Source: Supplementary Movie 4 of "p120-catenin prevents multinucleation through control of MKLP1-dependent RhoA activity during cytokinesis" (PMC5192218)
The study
The authors use mouse mammary tumour cell lines and human cancer cell lines to test what p120-catenin (p120), a protein known for its role in cadherin-based cell-cell adhesion, does during cell division, and how it relates to the small GTPase RhoA.

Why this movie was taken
It is the p120-depleted half of a pair; Supplementary Movie 3 shows untreated cells. U2OS cells carry a doxycycline-inducible shRNA against p120 (p120-iKD), here switched on with doxycycline. They express the RaichuEV-RhoA FRET biosensor, shown as a colour-coded YFP/CFP ratio image that reports RhoA activity; no colour key is visible in the two frames seen. The caption says H2B-mCherry (nucleus/chromatin) is shown in white. Single panel, 63x confocal, each image a sum of seven sections 0.85 µm apart. One stack every 5 min; printed clock reads 00:00 to 06:35 (h:min). Scale bar 20 µm.

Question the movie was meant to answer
Where and when is RhoA active as a p120-depleted cell goes through division, and what is the outcome of that division?

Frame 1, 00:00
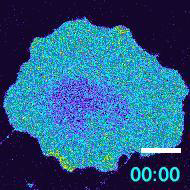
A single U2OS cell is in interphase, flat and firmly spread, spanning roughly 90 µm with a broad, scalloped margin and no sign of the rounding that marks mitotic entry. Its RhoA biosensor reports the local balance between GEFs, which load RhoA with GTP, and GAPs, which switch it off. Assuming the usual scale, activity is moderate across most of the cell and highest in small patches at a few marginal lobes, probably where RhoA drives actin assembly and contraction at the moving edge. The low central ratio probably marks the nuclear region, although weak sensor signal there could contribute. H2B is not distinct here, so I cannot judge chromatin state or count nuclei.

In normal division, RhoA supports cortical stiffening during rounding. At anaphase, centralspindlin and Ect2 at the spindle midzone confine active RhoA to the equator, where formins and ROCK-driven myosin II build the contractile ring. RhoA must then be tuned down as the ring matures into a midbody and the daughters separate. In other settings p120 restrains RhoA, partly through p190RhoGAP. This experiment asks whether, with p120 depleted, RhoA activity stays properly placed and timed, and whether the cell still yields two separate daughters.

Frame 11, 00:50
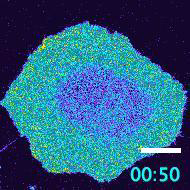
The cell is still in interphase and remodelling its edge in place, with no rounding or loss of spread area after 50 minutes. Lobes come and go around the margin. One flank withdraws into fine spikes, probably retraction fibres still stuck to the substrate, then fills in again to a smooth edge, as lamellipodial actin would do. RhoA-active patches at the rim are equally brief, lasting only a frame or a few at changing sites, which fits local GEF and GAP cycles coupled to protrusion and retraction.

The peripheral ratio falls early, then climbs until it ends somewhat above its start. This could be a real cell-wide rise in active RhoA, perhaps ahead of mitosis, but a focus or signal-intensity drift could do the same. The low-ratio centre is now a clearer oval roughly 45 µm long, too large for a typical U2OS nucleus, so it probably includes the thick perinuclear cytoplasm rather than the nucleus alone, as I suggested earlier.

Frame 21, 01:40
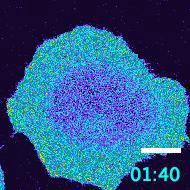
The cell stays in interphase, still flat and attached after 100 minutes, with no rounding that would signal mitotic entry. Its edge keeps turning over: one shoulder repeatedly draws back into a notch fringed with fine spikes, probably retraction fibres, while the neighbouring lobe pushes outward, and the opposite lower flank straightens as it withdraws. Brief high-ratio RhoA patches appear at the lobe rim (01:05), along the shoulder (01:15) and at the opposite tip (01:30), each largely faded within about 10 minutes. RhoA activation is therefore still local and short-lived at the margin despite the p120 knockdown.

The ratio across the whole periphery dips, recovers, falls again by 01:15, rises by 01:30 and drops once more. Swings this fast and uniform probably owe much to focus or signal noise, so the rise I raised earlier as a possible prelude to mitosis is not supported. The low-ratio centre looks broader and more diffuse, but I cannot infer chromatin condensation from it.

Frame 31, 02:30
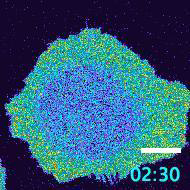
The cell remains in interphase at 150 minutes, losing only about 4% of its spread area with no rounding, while protrusion and retraction keep trading places around its margin. A high-ratio RhoA band lines the notched shoulder at 01:50 and has mostly faded by 01:55 as that edge smooths, consistent with brief contractile or actin-assembly activity. Further patches light up at opposite ends of the cell at 02:00 and at the lower tip at 02:10, and are weak within 5 minutes. The adjacent side lobe pulls back, leaving fine spikes by 02:20, and has spread out again by 02:30. Over those last 10 minutes, the lower tip withdraws into a spiky fringe, probably retraction fibres.

The peripheral ratio peaks at 02:00, falls sharply by 02:05, and swings again before ending higher at 02:30. The sliver of neighbouring cell follows these swings only partly, so a shared imaging effect probably explains some of them but not demonstrably all. The local patches remain the more credible signal of RhoA activation. H2B still shows no distinct chromatin, so preparation for mitosis cannot be judged.

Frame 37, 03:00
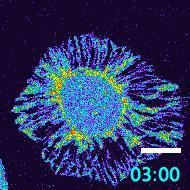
The cell is now entering mitosis: it abandons its spread interphase footprint and rounds up. Withdrawal begins along one side by 02:45, involves much of the margin by 02:55, then accelerates sharply. By 03:00 the cell body is only about 30 µm across, ringed by retraction fibres that still reach the old outline, so attachment points persist while the sheet between them has gone. In other cells, Cdk1-driven adhesion disassembly, Ect2-RhoA-myosin II contraction and osmotic swelling drive this rounding.

The high RhoA ratio now forms a patchy rim around the body, strongest near fibre bases, as expected if active RhoA is stiffening the new cortex. Thickness differences between rim and centre may exaggerate it, but the neighbour shows no matching rise. No sustained cell-wide increase preceded retraction. p120 depletion therefore has not prevented rounding or this RhoA rim. H2B remains indistinct, so chromosome condensation and the exact mitotic stage cannot be judged.

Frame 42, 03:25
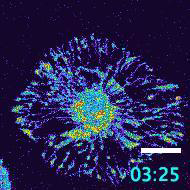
The cell completes most of its mitotic rounding, drawing its body in from about 30 to about 20 µm across while retraction fibres hold the old interphase outline. Those fibres thin and become beaded, probably as cytoplasm and membrane drain back or break into droplets, but their anchored tips give the daughters a possible track for respreading. The stack spans only about 5 µm, so some of the shrinkage may reflect a taller cell resting on a smaller base.

The RhoA-active rim breaks up within 5 to 10 minutes, so it probably marked the contracting margin more than a stable mitotic cortex. High ratio then appears in shifting patches, including an oblique streak at 03:15 and several spots over the lower body by 03:25, while the base of one thick fibre bundle stays high more consistently. The body neither elongates nor indents, so these patches are not evidence of a furrow. The cell is probably before anaphase, but indistinct H2B leaves its stage unconfirmed.

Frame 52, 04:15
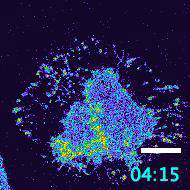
The cell leaves metaphase-like rounding and partitions into two bodies, but its RhoA activity jumps between the poles instead of settling at the equator. It is still round at 03:35 and elongates by 03:40, when activity peaks at the end beside the thick fibre bundle. Five minutes later that end has bulged into a broad, low-ratio lobe, a narrow waist has formed, and high activity now covers the far end of the opposite lobe; the waist itself is low. This speed fits anaphase elongation and furrow ingression, although no chromosomes are resolved.

Activity then lines the furrow-facing flank of the larger lobe at 03:50 and fills its adjacent half at 03:55, as the smaller lobe loses about a quarter of its area and the larger gains as much. By 04:10 the smaller lobe has doubled and the gap is closed. Alternating polar contraction could be pushing cytoplasm through a still-open waist; unequal pressure between the halves is known to destabilise furrows (PMC8065111). Changing cell height and respreading could also contribute, and 5-min sampling cannot give a period.

By 04:15 a high-ratio line crosses the continuous outline, with another patch at the smaller lobe's outer tip. The line could mark abutting daughters, a bridge or a furrow beginning to regress.

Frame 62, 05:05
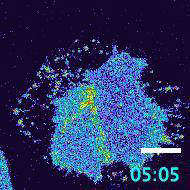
The post-mitotic cell re-adheres and spreads while a RhoA-active seam persists between two territories. Their combined footprint grows from roughly 50 to 60 µm across. The larger territory pushes a lobe out among the old retraction fibres by 04:40, and the smaller one broadens more slowly, leaving much of the interphase outline empty on its side.

The patch at the smaller territory's outer tip is reduced to a rim by 04:30 and largely gone by 04:40, and other marginal patches are brief. RhoA activity along the seam keeps relocating: the seam zigzags at 04:35, concentrates at one end by 04:45, thins by 04:50, strengthens by 04:55, and by 05:05 runs between notches in the outer margin with its strongest, branched patch at the opposite end. The overall dips at 04:40 and 05:00 also occur in the neighbouring cell, so they are probably imaging effects, but the shift of the hot spot along the seam is not explained by them. The smaller territory often has a higher ratio than its neighbour, although thickness could contribute.

Two abutting daughters with contractile or overlapping edges could make such a seam, as could a furrow or bridge that has never sealed. Because no gap opens between the territories and H2B resolves no nuclei, these frames do not decide whether they have separated.

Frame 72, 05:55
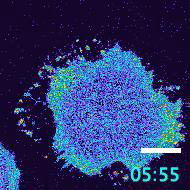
The two territories merge into what looks like one cell, so cytokinesis has probably failed after the furrow had nearly divided it. The RhoA-active seam breaks in the middle by 05:15, leaving a patch at each end. Only the patch beside the larger territory's protruding lobe is clear at 05:20, and none remains by 05:25. The whole field dims at that moment, but the seam is still absent when the general ratio recovers at 05:40 and 05:55, so its loss is real. A single broad low-ratio centre now spans the former boundary and the notch beside the lobe fills, although an indentation persists at the other end. The seam was therefore more likely a regressing furrow or unstable bridge than a finished boundary. Without p120, misregulated RhoA may have failed to stabilise the cortex there, but these frames cannot establish the cause.

The merged cell keeps spreading, gaining about a fifth in area and reaching about 70 µm across, as it advances among old retraction fibres. From about 05:40 RhoA activity concentrates at the advancing shoulder and opposite lobe, resembling the interphase edge pattern. Binucleation is likely, but H2B does not resolve nuclei, and tightly overlapped daughters are not strictly excluded.

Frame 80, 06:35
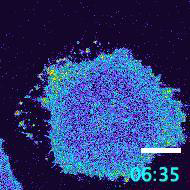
The merged cell consolidates as a single flat cell, which strengthens the case that cytokinesis failed. The last trace of the division, the indentation at one end of the former boundary, shrinks by 06:00 and has filled by about 06:15. No RhoA-active seam returns, and one broad low-ratio centre persists for the full 40 minutes. The untreated cell of the paired movie behaves differently: its daughters keep a notched outline and a narrow RhoA-active line between them that is still present about 7 hours after cleavage. That line becomes very faint for part of this time, so the filled notches here are stronger evidence of merging than loss of the seam alone.

Spreading continues to about 06:20 and then levels off at roughly two-thirds of the interphase area, leaving old retraction fibres unoccupied along one side. RhoA stays active at the shoulder facing those fibres throughout, longer than the brief interphase patches, perhaps where contractility and adhesion turnover hold that corner. The opposite lobe's patch weakens by 06:15.

The outcome is therefore probably one binucleate cell, though H2B never resolves nuclei. RhoA that wandered between poles instead of staying at the furrow after p120 loss fits this sequence, but one treated and one untreated cell cannot prove the cause.

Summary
A dividing cell must switch RhoA on at the cortex to round up and at the equator to cut itself in two, then turn it down as the daughters separate. For about 2 h 40 min this p120-depleted cell stays flat, with brief RhoA-active patches at its moving edge. From 02:45 it retracts, leaving fibres anchored along the old outline; a patchy RhoA-active rim accompanies the collapse at 03:00, then breaks into shifting patches (03:25). As it elongates at 03:40, RhoA peaks at one pole; by 03:45, when two lobes joined by a narrow waist have formed, it has switched to the opposite pole. It then moves to the larger lobe's furrow-facing side (03:50–03:55) while the smaller lobe shrinks and later refills. A branched seam lies between the respreading territories (04:05–05:10), with a hot spot that moves along it. The seam breaks at 05:15 and is gone by 05:25 as the territories merge. By 06:35 a single cell remains, covering about two-thirds of its interphase area, with RhoA active mainly at its edge. Cell-wide ratio swings were probably partly, and after division largely, imaging effects.

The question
Largely answered for this cell. RhoA was active at the retracting margin (03:00), in shifting patches on the rounded body (03:25), at one pole and then the other during elongation and cleavage (03:40–03:45), and beside and along the boundary until 05:20. I saw no clean equatorial band. The untreated cell also lacks a clean band in the frame where its waist first appears, but 5 min later a single RhoA peak lies between the daughters, and a line there, faint at times, is still present about 7 h later. Here two joined lobes became one outline by 06:15–06:35, so cytokinesis probably failed by late regression. This agrees with the authors' caption, which describes oscillating waves of RhoA activity and cytokinesis failure; I can resolve one clear pole-to-pole reversal, not a period. Binucleation is inferred, because H2B never resolves nuclei. One cell per condition cannot show that p120 loss or misplaced RhoA caused the failure.

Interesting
1. RhoA switches poles within 5 min, and the end that was high bulges out with low activity in the next frame. Alternating polar contraction may pump cytoplasm through the waist and destabilise the furrow. In the companion actin movie, a p120-depleted cell also throws large blebs while bright actin moves from one pole to the other, and the untreated cell does not. Confidence is moderate; imaging RhoA, myosin and cell volume every 15–30 s, with p120 re-expression, would test it.

2. The boundary lasts about 90 min after cleavage, and its RhoA signal breaks in the middle before fading at the ends. Furrow or bridge stabilisation may have failed, rather than initial ingression. Confidence is moderate; imaging anillin, a membrane marker and tubulin every minute would distinguish a regressing furrow, a collapsing bridge and fusion of separated daughters.

3. The merged cell respreads unevenly, leaving beaded fibre remnants along one side, while RhoA stays active at the adjacent shoulder from about 05:40 to 06:35. RhoA-driven contraction may oppose spreading there, or adhesions may be lost. Confidence is low; ROCK inhibition and paxillin imaging would test this.

